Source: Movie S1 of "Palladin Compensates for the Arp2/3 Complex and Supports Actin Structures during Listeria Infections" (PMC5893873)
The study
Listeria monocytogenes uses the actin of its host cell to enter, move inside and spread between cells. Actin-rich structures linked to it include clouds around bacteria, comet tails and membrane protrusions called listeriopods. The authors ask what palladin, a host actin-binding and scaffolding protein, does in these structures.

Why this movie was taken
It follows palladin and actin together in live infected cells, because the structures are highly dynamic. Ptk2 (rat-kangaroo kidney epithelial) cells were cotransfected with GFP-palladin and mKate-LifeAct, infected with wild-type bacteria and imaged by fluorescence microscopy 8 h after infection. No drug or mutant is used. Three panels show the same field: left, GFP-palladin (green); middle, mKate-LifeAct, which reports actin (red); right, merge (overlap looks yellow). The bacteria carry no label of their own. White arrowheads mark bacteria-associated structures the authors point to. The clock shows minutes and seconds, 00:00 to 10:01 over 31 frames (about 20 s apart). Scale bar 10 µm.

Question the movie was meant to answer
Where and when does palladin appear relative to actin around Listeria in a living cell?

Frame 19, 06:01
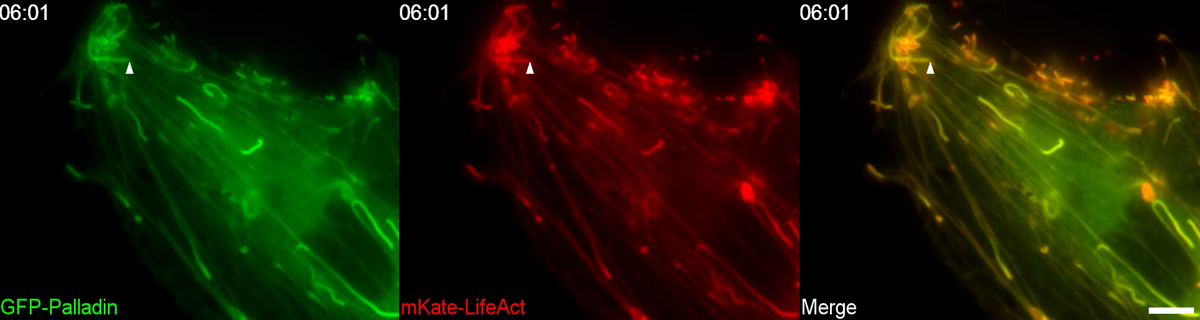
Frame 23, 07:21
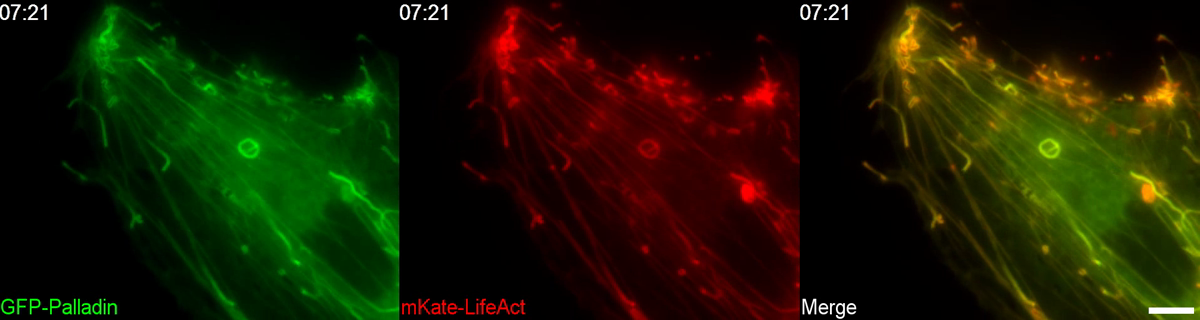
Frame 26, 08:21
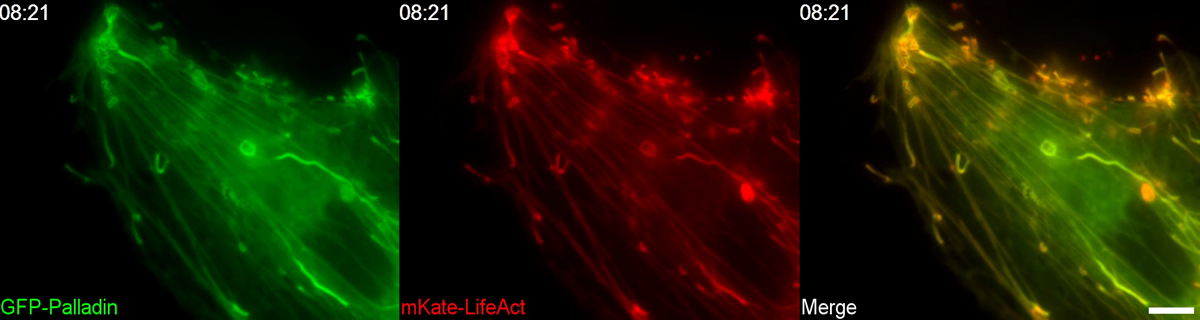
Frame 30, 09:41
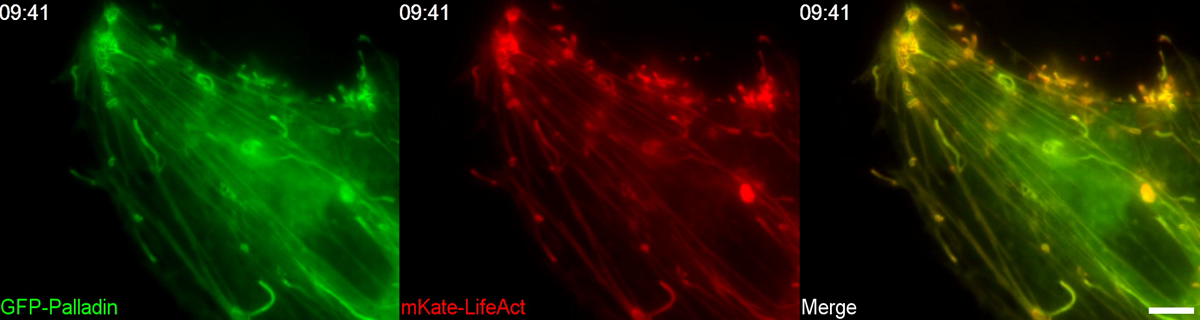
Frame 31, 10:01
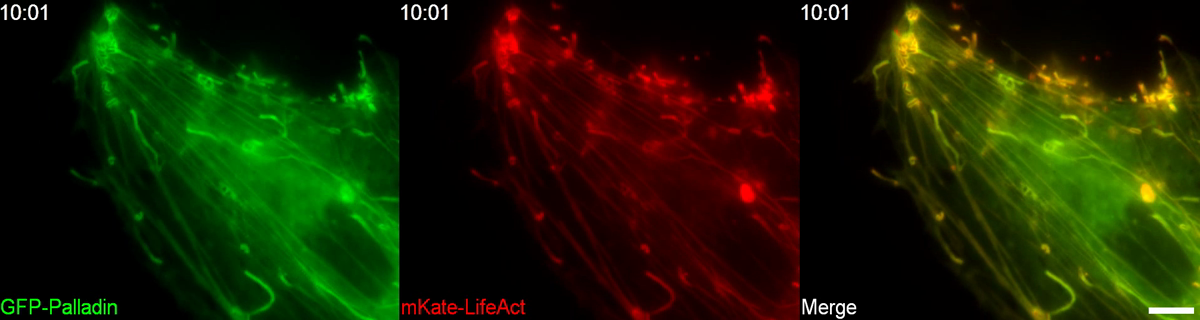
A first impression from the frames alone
A closed palladin and actin ring shrinks as a unit and outlives ordinary tails. The ring closes at 07:01, narrows from about 4.5 to 3.5 µm by 08:21 with its chord still visible, gains a bar at 09:01 and is still present at 10:01. Open tails in this cell fall to about 20% of their signal in 100 s, yet this ring is visible for about 180 s. Possible causes are a trapped bacterium rebuilding it, contraction of a crosslinked loop (with or without myosin), or slower disassembly of a closed, palladin-rich loop. Inward shortening of a comet tail would be an unusual mechanical behaviour. The frames do not separate these causes.

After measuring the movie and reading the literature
Two looped bacterial actin tails tighten inward
In one Listeria-infected cell, both actin-tail loops that could be measured narrowed after they were laid (one by about 36% in 80 seconds, one by about 25% in 120 seconds, mainly sideways), and one of the two also stayed bright longer than ordinary tails; why is untested.

The tests that would fix the cause (labelled bacteria, marked tail sectors, z-stacks, myosin inhibition, palladin depletion) cannot be run on these files. The one ring measured in another movie, S6, does not shrink. What follows rests on two closed loops in one cell that overexpresses palladin.

Listeria leaves behind it a tail of host actin, normally regarded as stationary and dissolving where it was laid (established knowledge). Here one bacterium's tail curls across itself and closes a ring with a chord at 07:01. The ring narrows from 4.1 to about 2.6 um in 80 s in green, 2.3 in red. Scaling the 07:01 image down by about 8% per 20 s reproduces the images to 08:21 in both colours, chord included, although one axis shrinks more than the other (0.61 against 0.78). Drift is negligible. The ring also lasts: 60 s after closure it keeps 75-99% of its signal, depending on channel and background, and 58-82% at 100 s, while clean open-tail sites fall to 21-30% in 80-100 s. After 08:41 another, out-of-focus tail crosses the ring, so the late bar and final size are not trustworthy.

A second loop, not used by the first reader, is an internal test. At 02:41 its bright tip has crossed the older tail and moves on. The loop left behind narrows from 5.0 to 3.8 um in 120 s in green, 3.4 in red, and fades to 23-31%. So narrowing does not seem to need a bacterium in the loop, and looping alone does not give long life. The case is imperfect: narrowing is almost all on one axis, and the top edge shows no inward motion. A U-turn drifts inward by 0.23-0.68 um; four of five straight sites shift by at most 0.12 um net, the fifth by up to 0.34 um.

Shortening or tension along the tail would explain the inward motion (inference, about 50%). For the bright ring, a bacterium circling ever more tightly remains a serious rival (about 30%): no steadily rotating front was found, but the test was weak. Chord brightness cannot decide, because a synthetic test showed the fit is biased. Persistence may mean a bacterium still adding actin, as in S6 and Fig 3A, or slower loss; undecided.

The passages and Figs 1-3 of the paper do not report this; Fig 4 was not opened. The nearest paper opened shows anillin-actin rings constricting in vitro without motors. What is left as new is the comet-tail case, with cause untested; limited searches found no earlier one.

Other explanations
(a) Bacterium circling on an ever tighter track, ~30% for the bright ring. For: circling occurs in S6 and rings are re-laid there; steady supply and loss would hold the total. Against: no steadily rotating bright front (phase green 136, 54, 112, 95, 116, 136 deg), but the first step fits rotation, sampling is 20 s and the test had no positive control; it does not explain loop C. Chord height (64, 70, 65, 75) cannot decide: the fit inflates a faded chord and reads 0.3-0.4 of ring height with no chord at all. (b) Tilt or focus, ~5-10%: fitted line width grows 0.45 to 0.58 um, and loop C's one-axis narrowing is what tilting would give; against, the ring shrinks on both axes and neighbouring fibres do not shift. No z-stack. (c) Transport by cytoplasmic flow or over the nucleus, ~10%: opposite sides move oppositely, straight tails mostly stay. (d) Uneven loss from the outer side of the tail, ~10%: ring ridges move ~0.7 um, more than the tail half-width, but loop C's smaller shifts (~0.45-0.9 um) are closer to it. (e) Myosin, palladin or another crosslinker as cause: untested.

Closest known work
Nearest opened: PMC8319318 (passages): anillin-actin rings several um wide constrict in vitro without motors, faster with filament disassembly. Same: micron-scale crosslinked actin ring tightening. Differs: purified proteins, anillin, slower (stabilised rings up to ~5% in 300 s). Left as new: narrowing of pathogen comet-tail loops in a living cell, 2 loops, cause unknown. PMC5893873 (opened; source): does not report it. Not opened, search openings only: PMC3420904 (palladin and alpha-actinin networks), PMC5077295 (actomyosin rings contracting), PMC3891563 (baculovirus comet tails). Searches for comet-tail contraction found no case; one further search was refused at the call limit.

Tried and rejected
Chord brightness as evidence against re-laying: fit biased. Rotating front: not resolved, no positive control. Tiny upper-right loop: affine fits unstable, scales up to 38 and some above 1, so neither for nor against. Ring fit after f27: centre and diameter jump. 'Closed palladin-rich loops inherently live longer': loop C fades to 23-31% in 120 s. 'Total signal flat': depends on background, 75-99% at 60 s. 'Bar at 09:01' as part of the ring: another tail passes there at that time, so its origin cannot be told.

